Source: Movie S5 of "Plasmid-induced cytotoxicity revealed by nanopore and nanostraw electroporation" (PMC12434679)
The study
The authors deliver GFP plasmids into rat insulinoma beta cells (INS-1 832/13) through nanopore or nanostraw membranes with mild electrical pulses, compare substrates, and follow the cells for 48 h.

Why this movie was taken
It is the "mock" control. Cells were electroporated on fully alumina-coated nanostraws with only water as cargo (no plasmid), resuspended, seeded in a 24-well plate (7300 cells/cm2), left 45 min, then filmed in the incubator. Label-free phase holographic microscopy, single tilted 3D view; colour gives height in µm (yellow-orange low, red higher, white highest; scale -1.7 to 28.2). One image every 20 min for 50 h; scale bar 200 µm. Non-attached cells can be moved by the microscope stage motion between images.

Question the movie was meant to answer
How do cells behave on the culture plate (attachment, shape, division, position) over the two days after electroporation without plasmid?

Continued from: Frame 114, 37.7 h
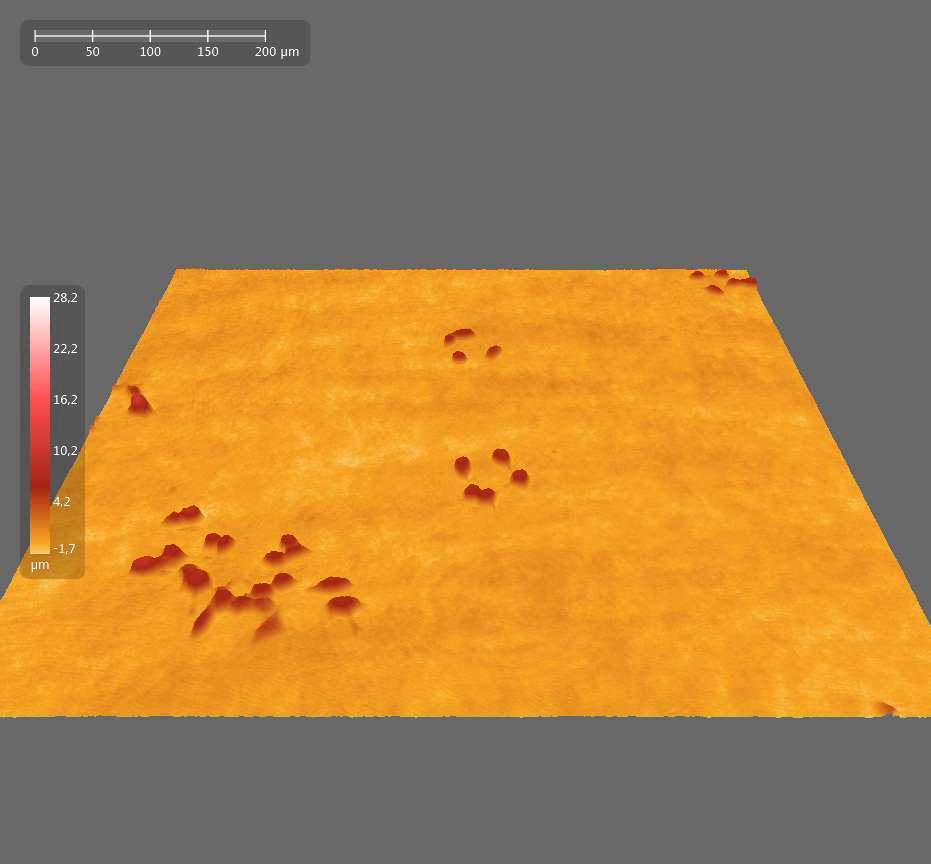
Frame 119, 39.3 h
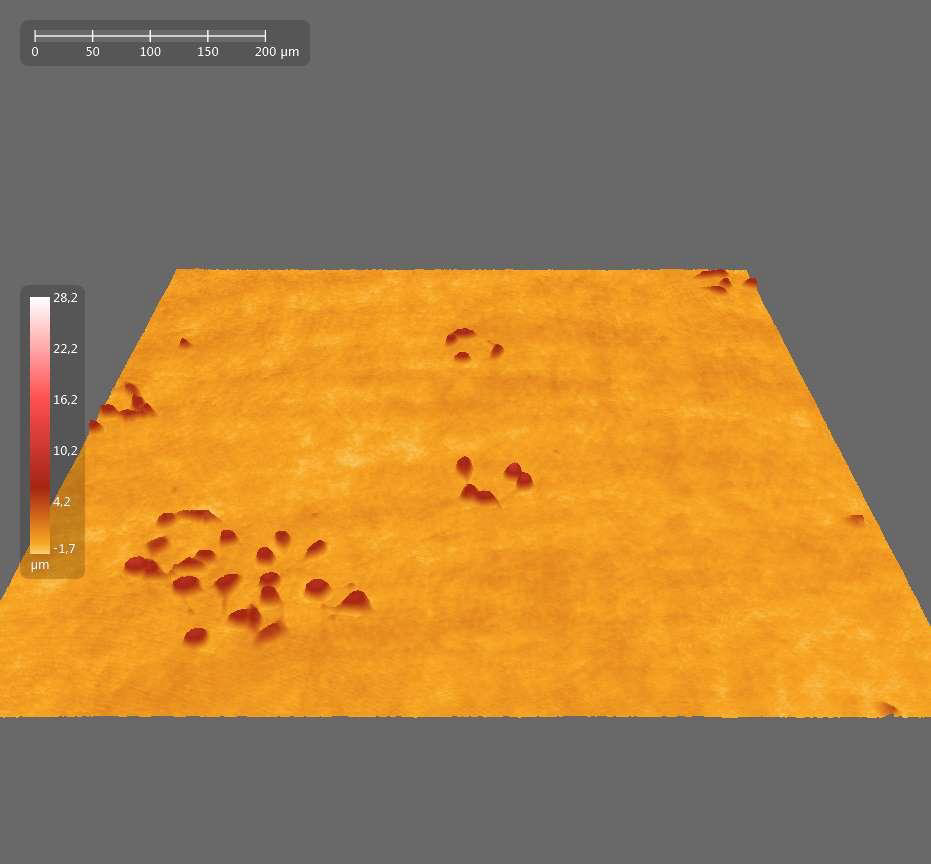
The beta cells in the large group continue to disperse by crawling, so a crowded cluster becomes a loose field of roughly twenty separate or barely touching bodies. The front chain breaks up: its tapering spindle detaches by 38.3 h and shortens to a compact lens by 39.3 h, probably as its rear adhesions release and the cortex contracts. Fine strands beside some cells may be retraction fibres. The body count rises little, so parting explains most of the change better than division.

Contacts remain brief and reversible. The two margin cells, earlier nearly still, touch from 38.3 to 39.0 h and then part, while in the middle group two singles join by 39.0 h.

The tall edge cell lowers into a branched group of several lobes, with other bodies appearing beside it from 38.0 h. This favours a compact group unstacking, plus arrivals, over the single contracted cell proposed earlier; division cannot be excluded. A low cell also enters gradually at the opposite edge, consistent with crawling.

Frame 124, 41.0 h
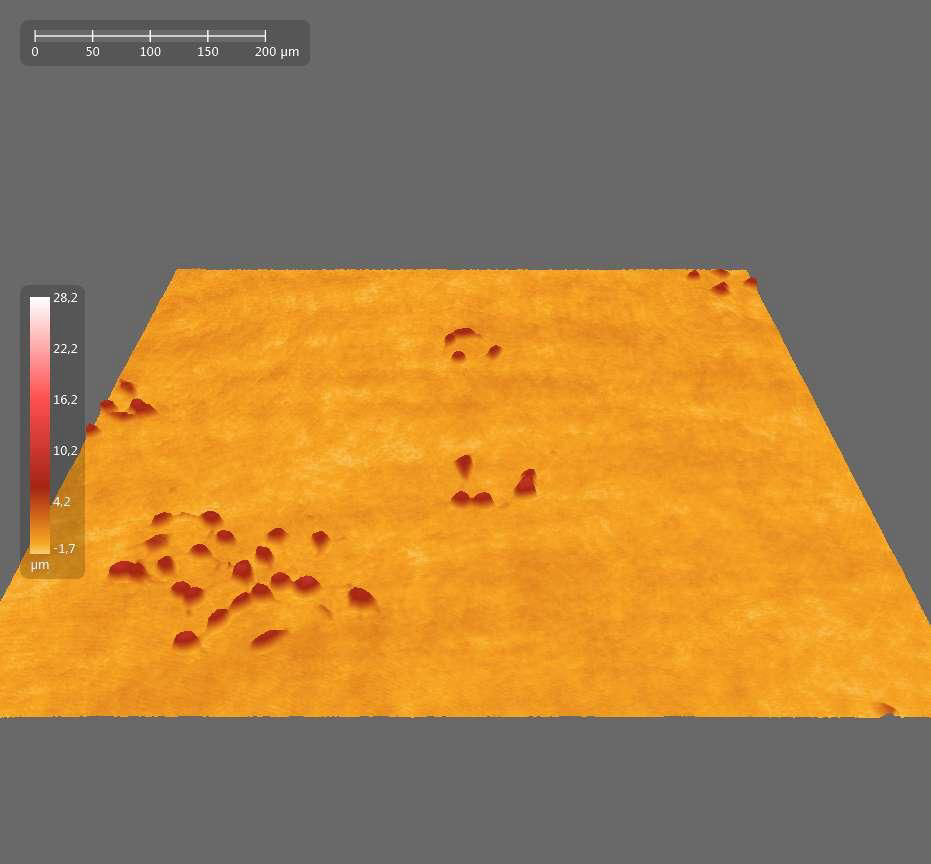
The beta cells keep dispersing and relinking by crawling, and one in the large group very probably divides. A lens-shaped single cell there rounds into a dome at 40.3 h and at 40.7 h shows two equal lobes that are still there at 41.0 h, while its neighbours stay in place. The dome's phase volume is about twice that of many nearby single cells and is unchanged, within a few per cent, after it splits. Rounding followed by an even split within 20 min is what cytokinesis would give, since adherent cells generally loosen their matrix adhesions and round up to divide (PMC10104879). Two cells sliding apart is less likely, but DNA and spindle are unlabelled.

At the group's far side, a long, low spread cell shortens into a compact body by 40.7 h, leaving a thin strand to its neighbour. Probably actomyosin contraction releases its adhesions faster than the last contact. Elsewhere, a stacked-looking pair extends, meets another cell and links with a front body that stretches out, forming a head-to-tail chain by 41.0 h, so regrouping is now linear rather than piled.

The middle group's outer pair instead compacts into one taller body. Two bodies near opposite side edges vanish within 20 min, suggesting that loose cells or fragments persist.

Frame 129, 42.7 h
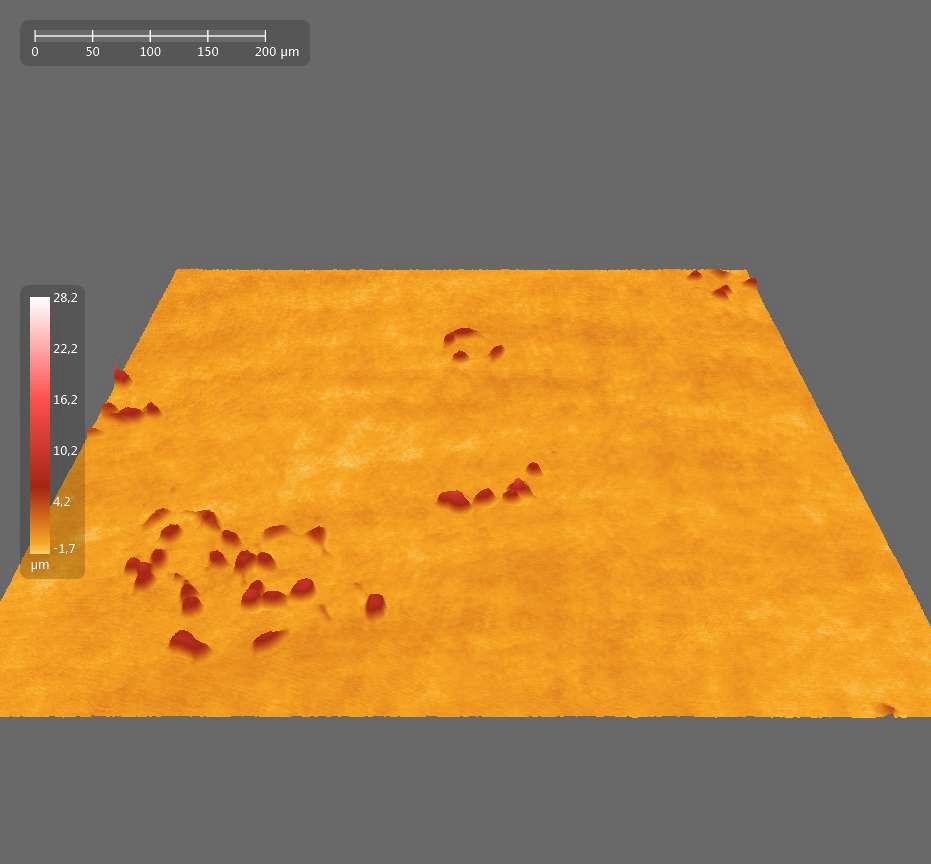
The beta cells are regrouping into short-lived clumps, and the head-to-tail chain proved transient. By 41.3 h the chain in the large group breaks: three cells draw into a compact clump, one cell is left apart beyond it, and the foremost reaches the front dome. That pair makes a two-lobed body by 41.7 h, then a smoother, tailed one. Probably cell-cell contacts and actomyosin contraction shorten and pull cells together as weaker links give way. The clump partly reopens by 42.7 h, while the outlying spread cell contracts into a taller dome. The two lobes of the probable division stay paired throughout.

In the middle group, a second candidate appears: a tapered single cell rounds into a dome at 42.0 h and is two-lobed at 42.3 h with similar phase volume. By 42.7 h it is gone from its place, and the nearest neighbour has gained about its volume and become two-lobed. It therefore joined that neighbour, probably after releasing its adhesions; whether it divided first rests on one frame. The compact outer body reopens into about three lobes with no gain in volume, so it was stacked cells rather than a lasting fusion of outlines.

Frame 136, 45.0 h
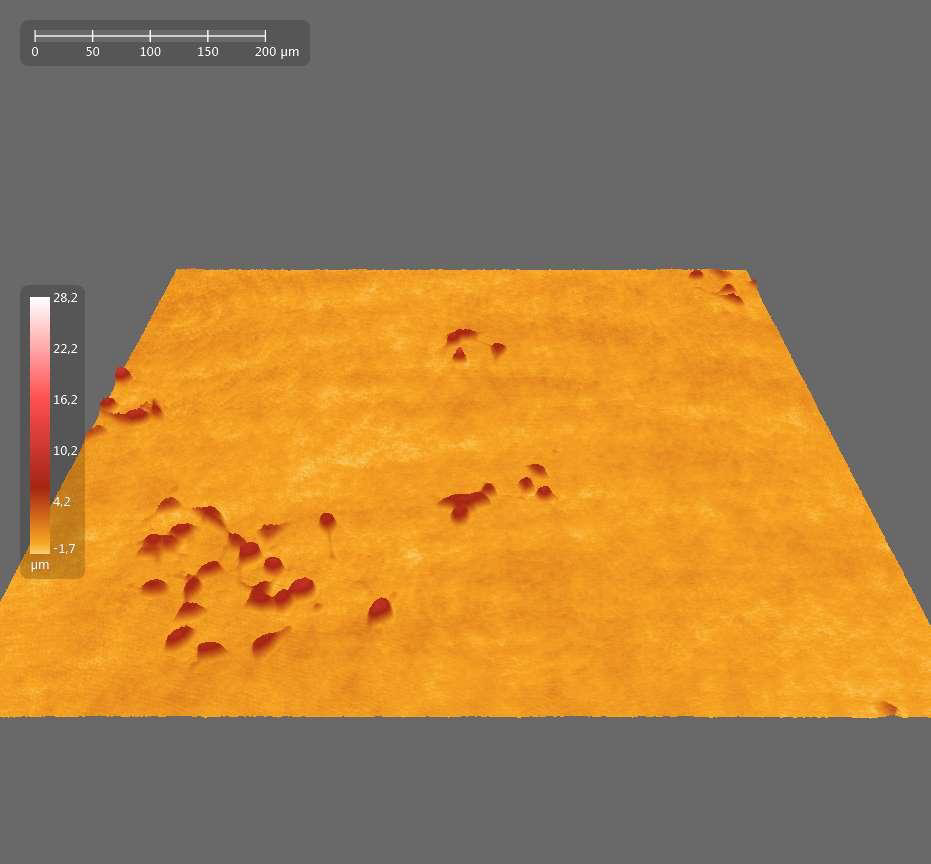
The beta cells release their clumps again, so most of the last regrouping proves reversible. In the large group, the front two-cell body develops two lobes by 44.7 h and parts into two cells by 45.0 h. Because two cells were seen joining there, this is separation rather than division. The two lobes left by the probable division at 40.7 h also part, into separate cells by 44.3 h, which fits sister cells re-spreading. The three-cell clump loses one cell by 43.3 h, while the others link with a neighbour, and further back cells stretch into a chain: contacts break and form side by side.

On the group's far side, a tapered cell loses its neighbour and contracts to a compact dome by 44.0 h, yet a thin strand stays behind it through 45.0 h. This is probably a retraction fibre still stuck to the plastic after the cell body pulled in.

In the middle group, cells briefly align into one chain at 43.3 h, which breaks by 44.0 h. The large body then puts out a frontal lobe, supporting the idea that the missing cell joined it, while the cells beyond separate. The far group changes little, and no new division is clear.

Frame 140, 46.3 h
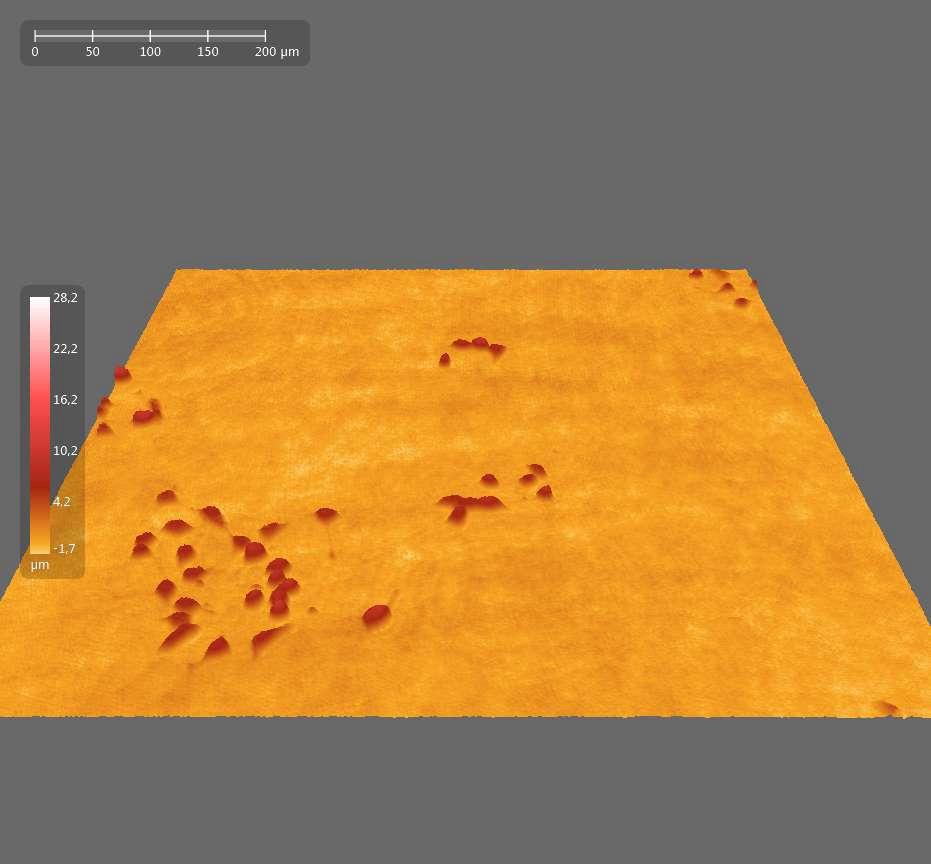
The beta cells keep swapping partners, so at two days the population still combines crawling with reversible cohesion. In the large group, the compact clump tightens by 45.7 h, then lets one cell go while its tall member meets the cell behind. By 46.3 h four or five lobes form a column, probably as cadherin contacts and contraction pull neighbours together while older links yield. Nearby, the two probable sister cells from the 40.7 h split touch again at 45.3–45.7 h and part by 46.0 h, so they handle contact like any other neighbours and this is no new division. At the group's rear, a chain resolves into separate cells; one stretches away by 46.0 h, then shortens.

The strand-bearing dome flattens and widens while its strand stays put, strengthening the retraction-fibre reading and suggesting the cell can re-spread. The middle group's large body extends sideways into a bar as its small neighbour withdraws. The far group's outer cells link into a three-lobed chain, leaving one cell outside. No new division is clear.

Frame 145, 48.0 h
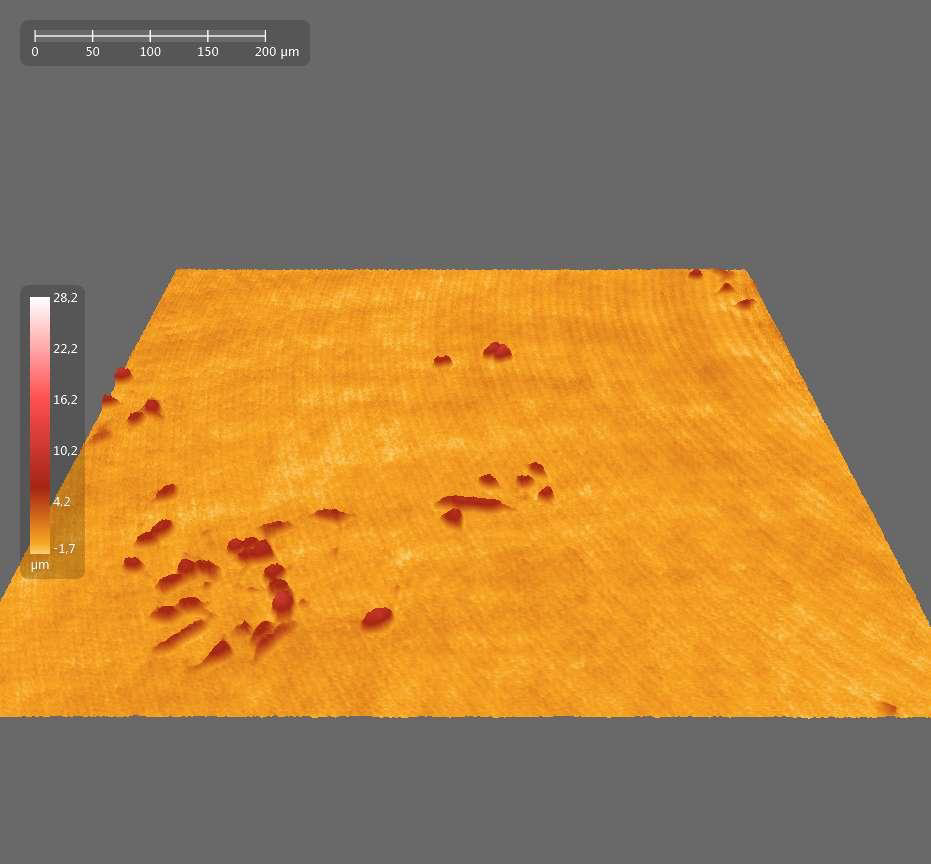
The beta cells are regrouping mainly within existing clusters, where they shorten chains and gather neighbours, while cells elsewhere spread or part. In the large group, the column loses one inner cell to the front spindle by 46.7 h, and its remaining cells reorganise into a line ending in a taller dome. At the rear, a tailed cell that has been single for hours pulls in to a rounded dome at 47.3 h, and at 47.7 h two equal lobes stand in its place, touching the two cells beside it. The dome and those two cells account for only three of the four lobes, and their summed phase volume hardly changes. A second rounding and even split within 20 min is best read as division; a hidden stacked cell is the alternative.

The far group's chain breaks into two pairs at 47.0 h, then gathers into a compact mound by 47.7 h, leaving one cell apart, so cohesion there is still reversible after two days.

Elsewhere, the front spindle thins and lengthens, an outlying rear cell flattens, and the side-edge body opens into two, so substrate traction also persists.

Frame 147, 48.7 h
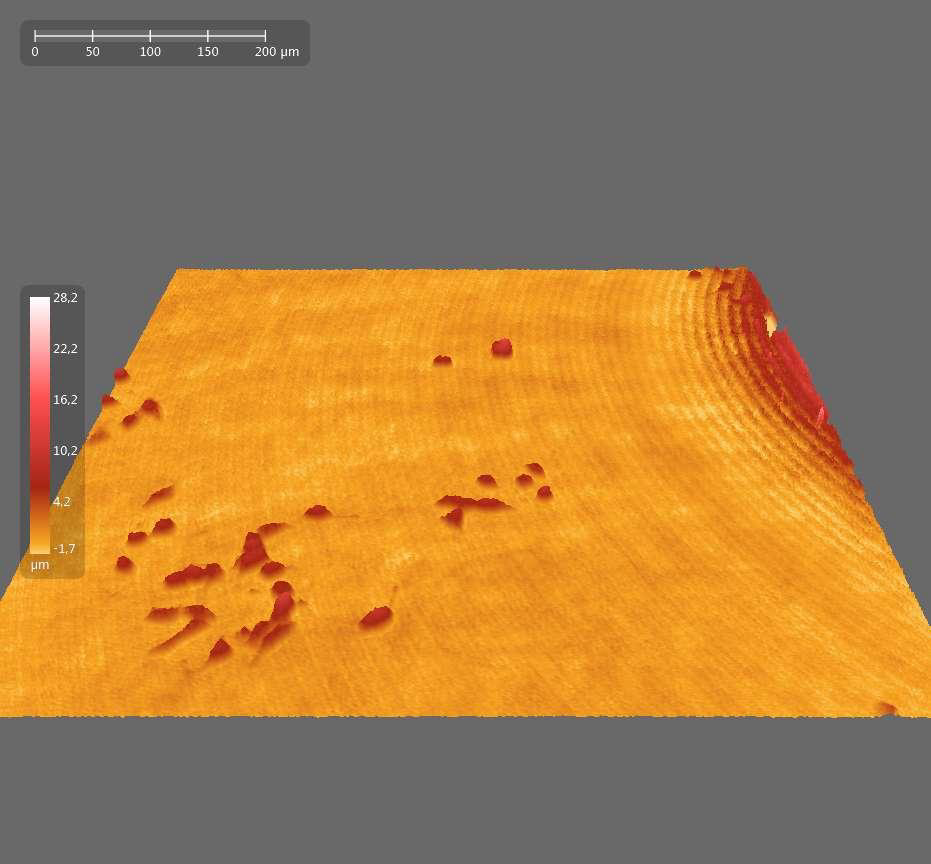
The beta cells keep pulling inward and relinking, so contraction and cohesion still compete with substrate traction. The outlying rear cell, which had flattened, draws into a small dome by 48.3 h, and by 48.7 h a thin strand lies along the side it left, pointing toward the middle group. This is probably another retraction fibre, showing that spreading is reversible even after two days.

In the large group, three neighbours join into a low chain, and the rear clump, with the two lobes of the probable division inside it, narrows and extends to touch the flat cell behind it. The tall dome bridges to the front cells, while an elongated body beyond the group parts into two. These contacts and separations involve cells already present, so they are not evidence of further division.

The far mound tightens into a smoother, taller dome, consistent with stronger cohesion or stacking. The broad fringed "height" that rises along the far side edge from 48.3 h is almost certainly an optical disturbance, not a cell sheet, and leaves cells there unreadable.

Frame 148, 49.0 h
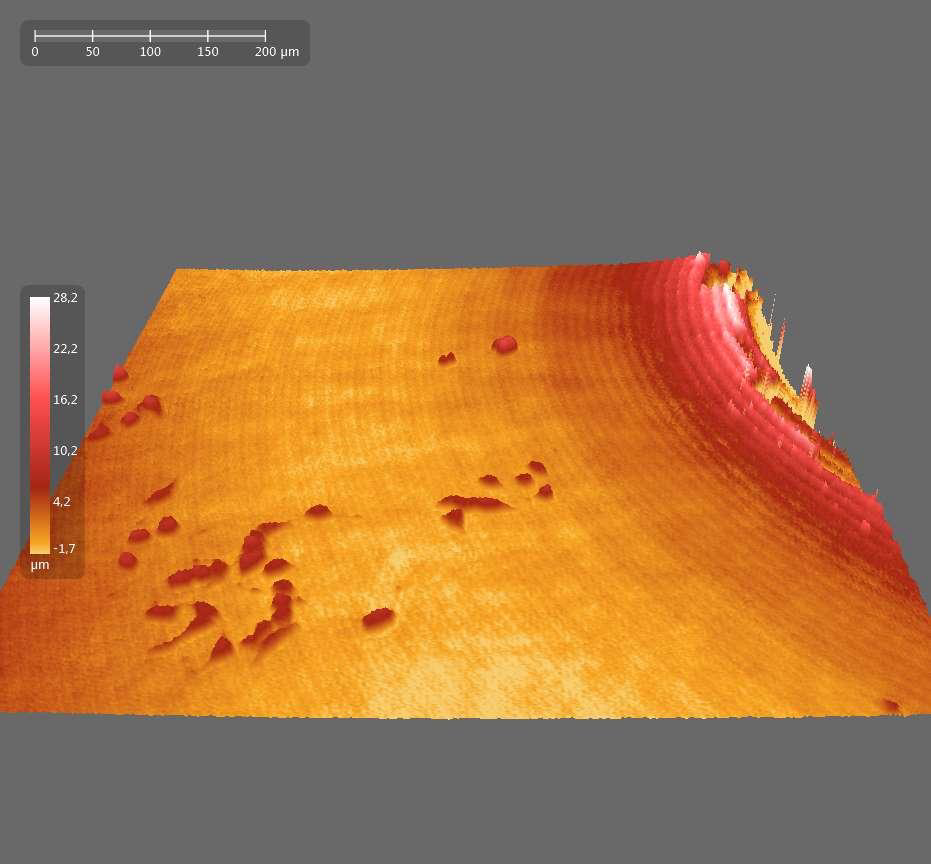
The beta cells mostly hold their ground over these 20 min while a few trade contacts, so the adhesions and cohesive links described earlier still operate at 49 h. In the large group, the low chain near the front separates: one end becomes a compact lens, while the other thickens and joins the neighbouring spindle as a tailed body. Contraction probably breaks the weaker link as a new one forms, and cells already present account for both bodies. The tall dome behind them looks lower and more lobed, consistent with unstacking, although the shifted background makes its height unreliable.

The thin strand beside the outlying rear cell is fainter but can still be followed once the tilted background is allowed for, so a retraction fibre is still attached there. The far mound stays compact, and no division is clear.

The much larger fringed rise along the far side is an optical disturbance; the cells it hides cannot be called lost.

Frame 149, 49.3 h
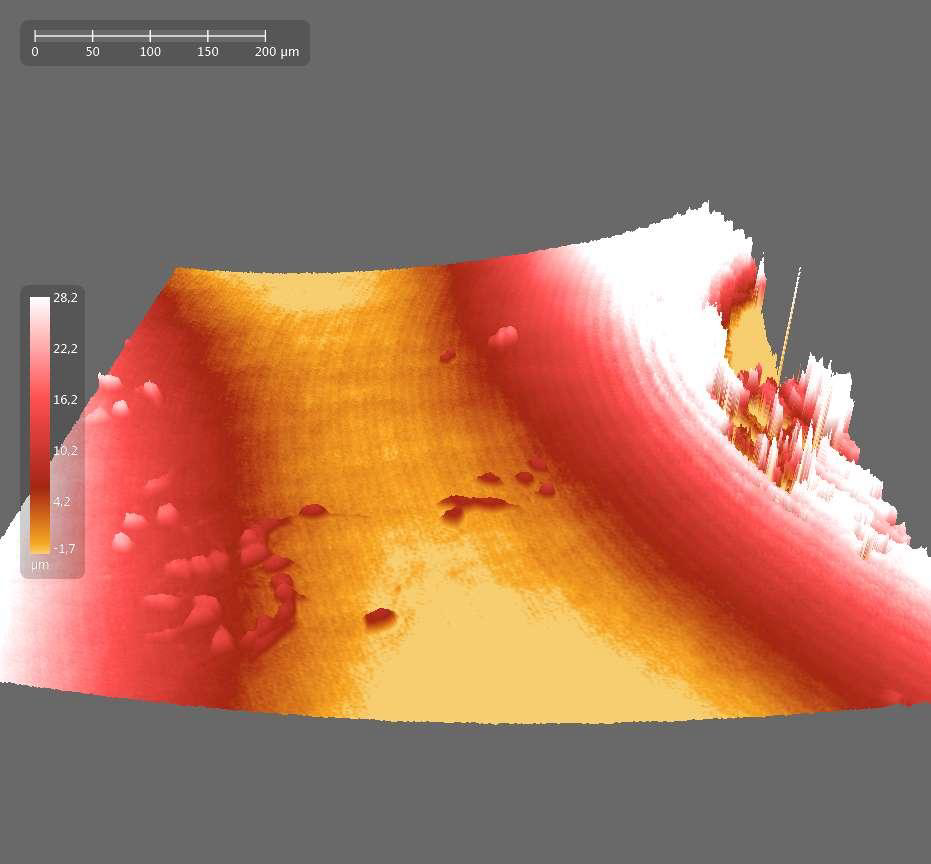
The beta cells hold their places over these 20 min, so their adhesions and mutual contacts persist. The singles and pairs behind the large group, the bar-shaped body and its small neighbours in the middle group, and the lone front cell all keep their positions.

In the large group, the front column now forms a more continuous curved chain, and the former tall dome behind it shows distinct lobes. Both fit neighbours sliding and tightening contacts, probably through cadherins and actomyosin. The far mound also looks two-lobed, more likely loosening of stacked cells than division, since it was built from cells already present.

The thin strand beside the outlying rear cell is clear again, so its paleness at 49.0 h was lost contrast, and a retraction fibre still stuck to the plastic remains the best reading.

The steep rise along both sides is a worsening optical disturbance, so absolute heights cannot be read as rounding or swelling.

